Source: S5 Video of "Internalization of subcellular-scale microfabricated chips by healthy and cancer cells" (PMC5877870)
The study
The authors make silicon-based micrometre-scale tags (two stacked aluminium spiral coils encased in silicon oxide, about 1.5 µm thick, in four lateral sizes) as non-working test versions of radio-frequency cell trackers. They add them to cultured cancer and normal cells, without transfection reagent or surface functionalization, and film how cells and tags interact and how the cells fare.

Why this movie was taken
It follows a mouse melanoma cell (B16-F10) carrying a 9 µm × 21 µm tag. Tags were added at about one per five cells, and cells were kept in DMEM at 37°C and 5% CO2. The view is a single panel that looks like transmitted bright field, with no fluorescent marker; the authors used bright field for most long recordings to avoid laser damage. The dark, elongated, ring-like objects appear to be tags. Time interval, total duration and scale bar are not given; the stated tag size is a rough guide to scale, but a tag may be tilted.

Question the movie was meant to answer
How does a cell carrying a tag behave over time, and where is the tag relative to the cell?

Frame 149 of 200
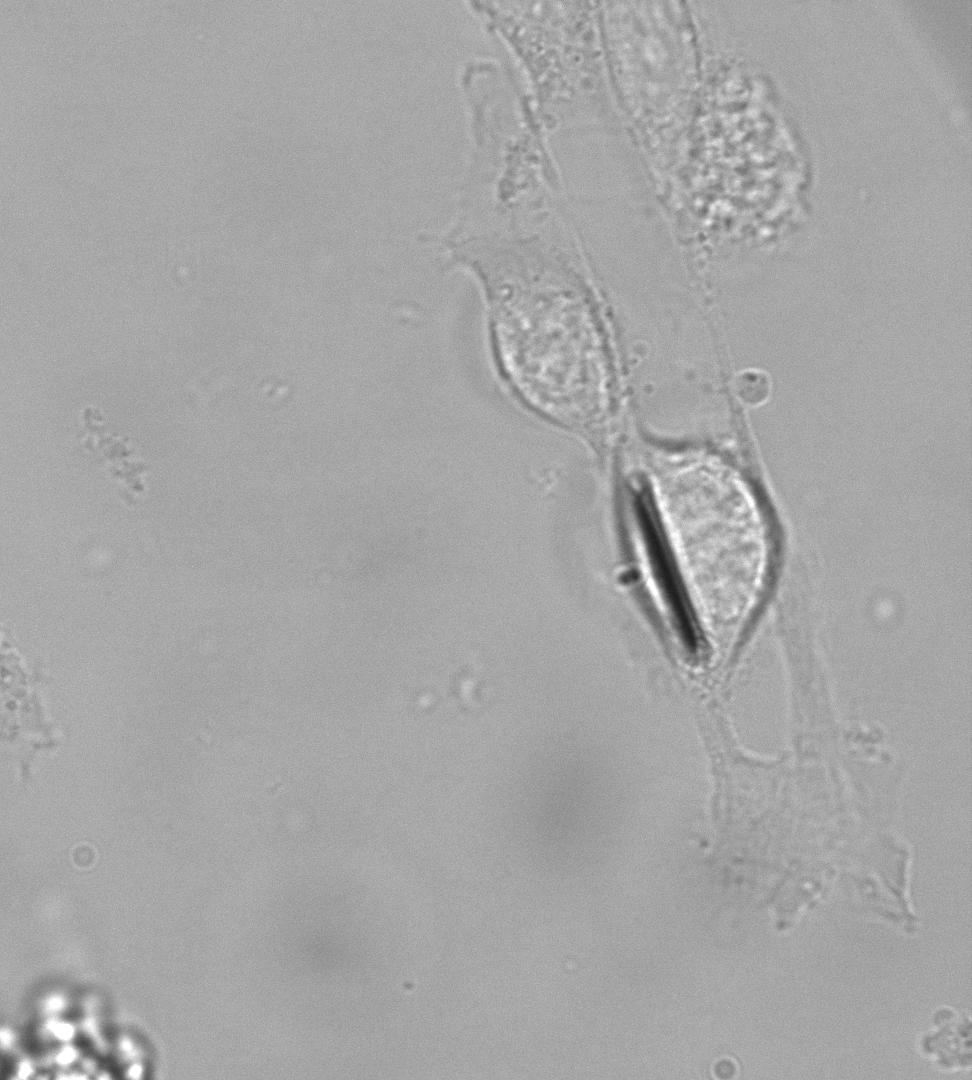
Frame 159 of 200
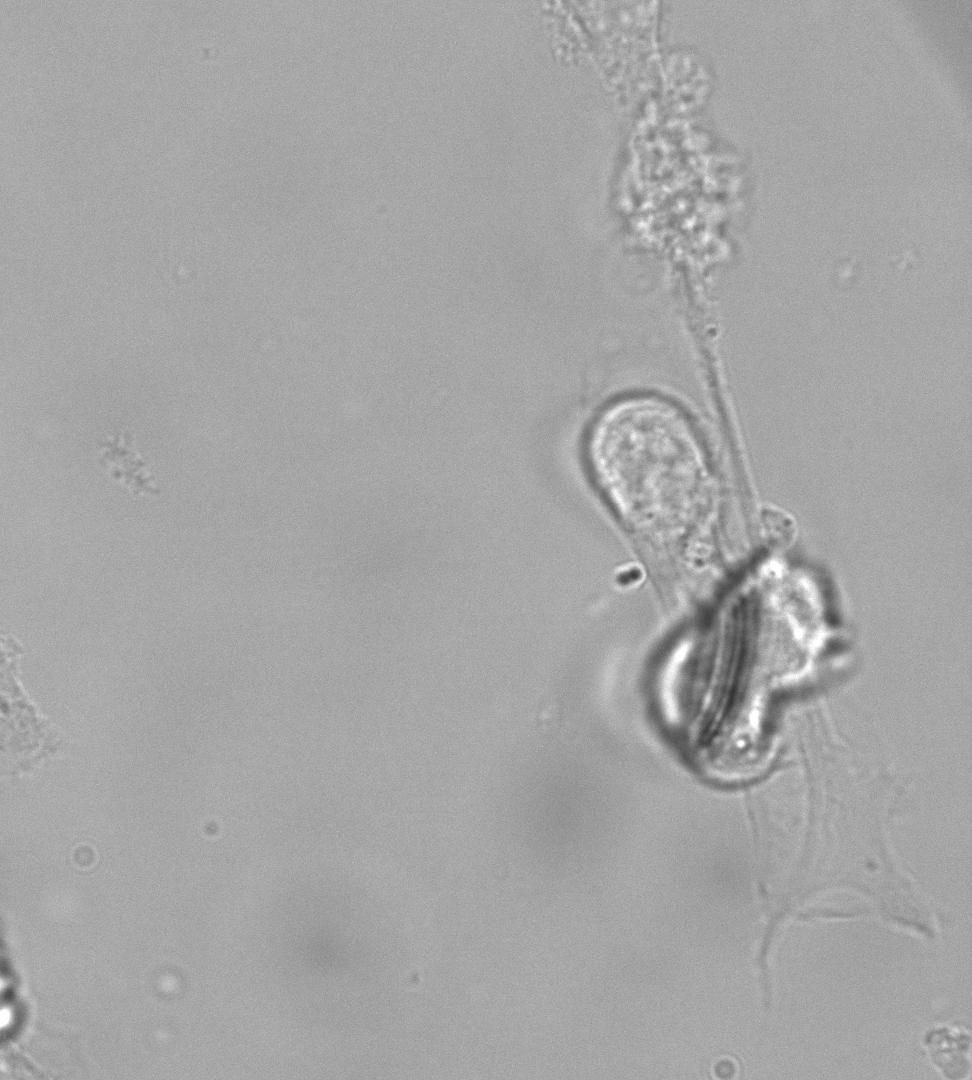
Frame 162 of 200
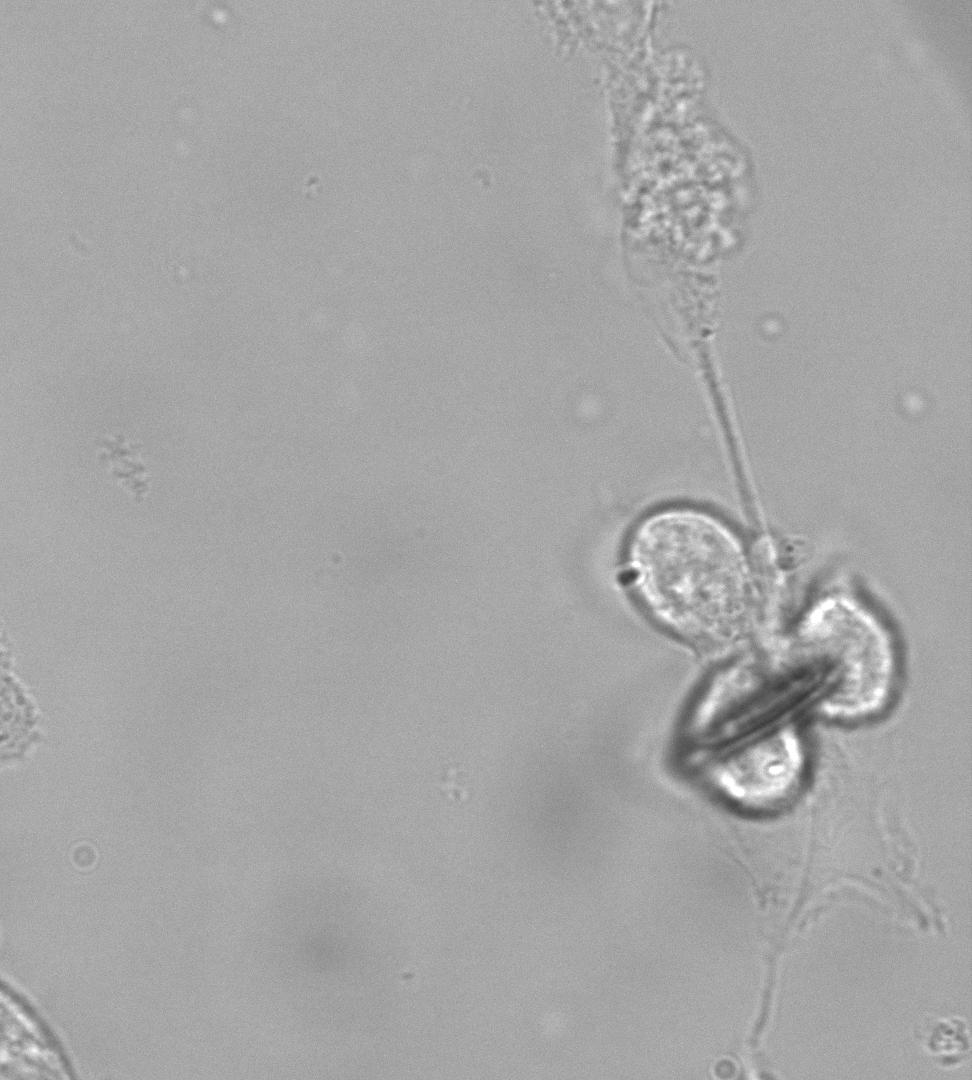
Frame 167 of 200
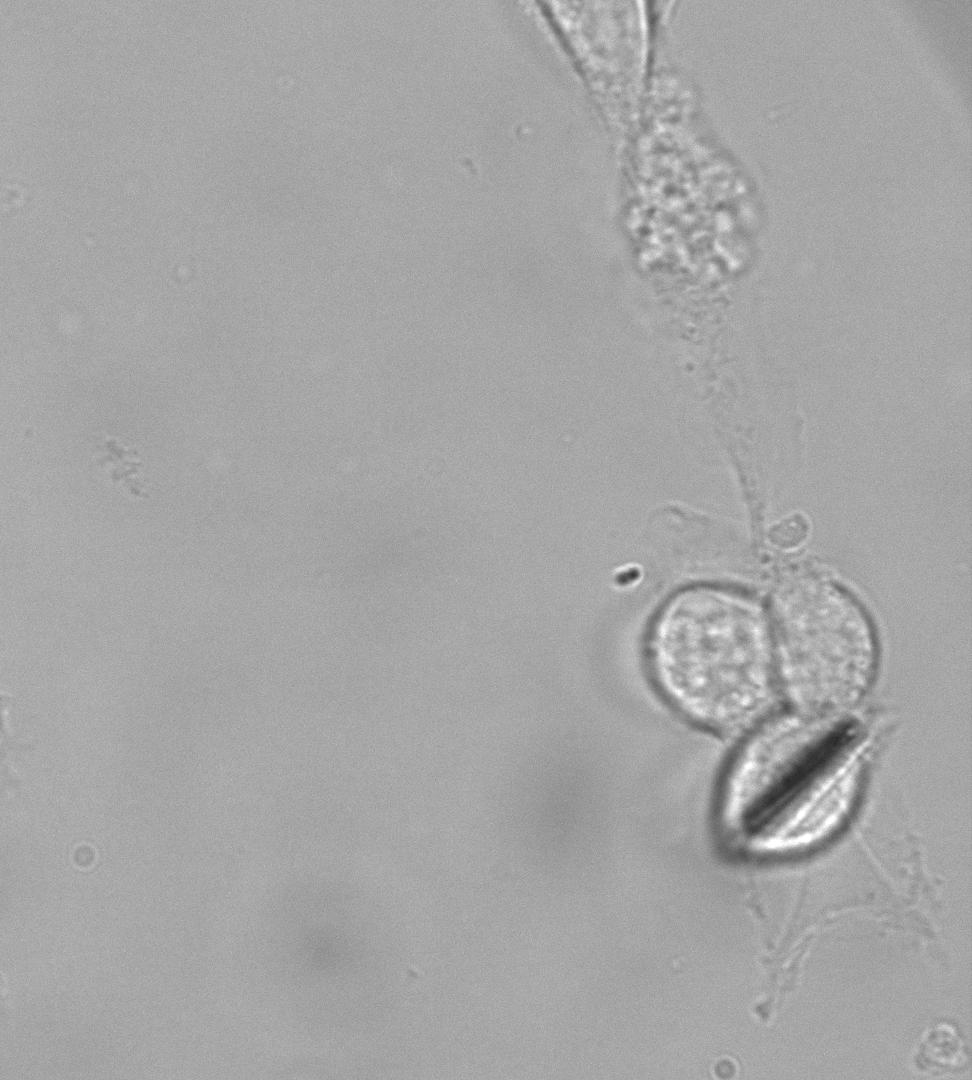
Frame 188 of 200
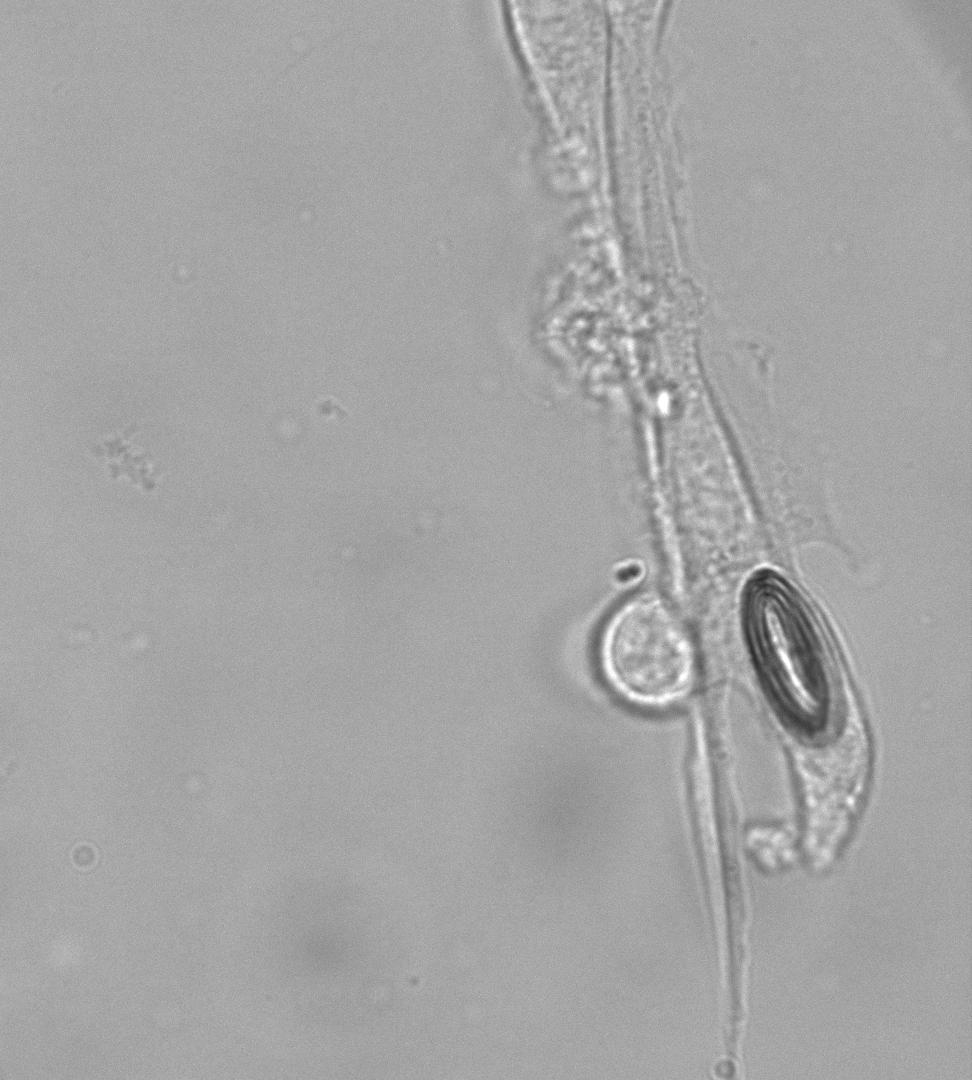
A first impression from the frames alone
The tag runs through the closing neck but is withdrawn whole into one daughter. Seen: at frames 160-162 the plate spans both lobes along the division axis. By frames 165-167 it lies wholly in one lobe and the cleft looks complete. Established: furrows can stall or regress on obstructions such as trapped chromatin. Inference: the furrow may push out a smooth rigid plate, or the plate may slide toward the lobe holding most of it. The opposite causality, with the plate orienting the spindle axis, is also possible.

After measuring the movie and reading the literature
Dividing cell leaves rigid tag in one daughter
In one filmed division, a stiff 21 µm tag overlapped the pinching waist of a melanoma cell as seen from above and within about four frames lay entirely in one daughter; whether it really passed through the waist was not imaged.

The test that matters most, optical sections through the waist, does not exist. What follows is the view from above, for one division.

A B16-F10 cell rounds up with a 21 µm plate at one side (frames 152-157), then cleaves. From 159 to 162 the plate overlaps both lobes, with 35-43% of its length inside the upper outline; this falls to 23%, 12% and 2% at 163-165. Debris on the dish stays put. By 170-172 the tag-bearing daughter has its own rim, touching its sister at the tag tip, and both later spread. So the first reader's observation stands, with spanning from 159 to 163 and good alignment only at 162-163.

The inference that the furrow pushes the plate out is not decided. In favour, the waist stays at 65-72 px (about 7 µm) for three frames while the plate overlaps it, and the receiving lobe has a pointed far corner at 162-166. Against, the interface then measures wider (90-103 px), the plate is foreshortened enough that its ends could differ by 5-12 µm in height, it is out of focus at 160-161, and the receiving lobe already held 57-65% of it. The pointed corner may only show a plate longer than its cell. The untagged neighbour narrows faster, but this is one cell against one. I put the plate truly in the neck at about 0.55 and active expulsion at about 0.2.

The opposite causality, the plate setting the spindle, is disfavoured: before cleavage the plate lay about 60-90° from the later division axis and turned only as the furrow formed. Chromatin is invisible and the cell may have turned.

In other movies, two tagged MCF-7 divisions (S7 194-199, S8 184-190) also end with the tag whole in one daughter, but neither clearly spans the waist. Inheritance by one daughter is 3 of 3; spanning is 1 of 3.

The paper reports S5 only as a successful division; the two figures opened, 2 and 3, show no division sequence. The nearest published result is chrysotile in the bridge, where some cells finish and deliver the fibre to one daughter, though most regress. Nanotubes of about 20 µm instead gave binucleate cells. What is left as new is one wide engineered plate at an early furrow with apparent completion: a new case of a known kind, of modest interest until many divisions are sectioned.

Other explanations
1. Projection: one end rode over or under the sister lobe, never in the neck. FOR: blur, foreshortening, single plane; Fig 2c shows another tag standing upright at one side of its cell. AGAINST: waist plateau; unbroken overlap. About 0.4.
2. Active expulsion by the furrow. FOR: plateau, then loss of overhang; pointed far corner. AGAINST: the corner may only mean the plate is longer than the daughter; the larger share was on that side from the start. About 0.2.
3. The plate oriented the spindle. AGAINST: about 60-90° off the later axis before cleavage. Chromatin is invisible and the cell may have turned. About 0.1.
4. Furrow regression. FOR: interface widens at 163-165; contact at the tag tip persists. AGAINST: separate rims at 170-172 and separate spreading. Midbody not visible. About 0.15.
5. Drift or splice: not supported.
These are not mutually exclusive, so they do not sum to one.

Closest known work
Nearest: PMC4891019 (passages opened): chrysotile fibres in the intercellular bridge; most cells regress, but some finish and deliver the fibre to one daughter. Same: rigid object at the division site ends in one cell with apparent completion. Differs: thin fibre, late bridge. Left as new: only a wide engineered plate (9 × 21 µm) overlapping an early furrow, n = 1.
PMC4910772 (opened): about 5 µm nanotubes pass to daughters without delay; about 20 µm ones span the ring, division takes almost 3 h and ends binucleate. It also summarises Jensen 1996 (not opened). Same: object of about 20 µm across the ring. Differs: opposite outcome.
PMC5355243 (passages opened): asbestos across the cytoplasmic bridge with cytokinesis failure.
PMC7279308 (opened): silicon chips in HeLa; no match for division terms.
PMC8046988 (search abstract only): laser tags for cell tracking.

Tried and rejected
Automatic dark-pixel segmentation failed at about 158-162 because cell rims merge with the tag; hand-placed points with overlays were used. A furrow-delay comparison was dropped: 1 cell against 1, and the untagged waist is unreliable at 78. Real time was not assigned, as S5 has no time stamp. Spindle orientation by the plate was tested by angles and disfavoured. Searches on cell-in-cell furrow blocking and laser tags gave no closer case.

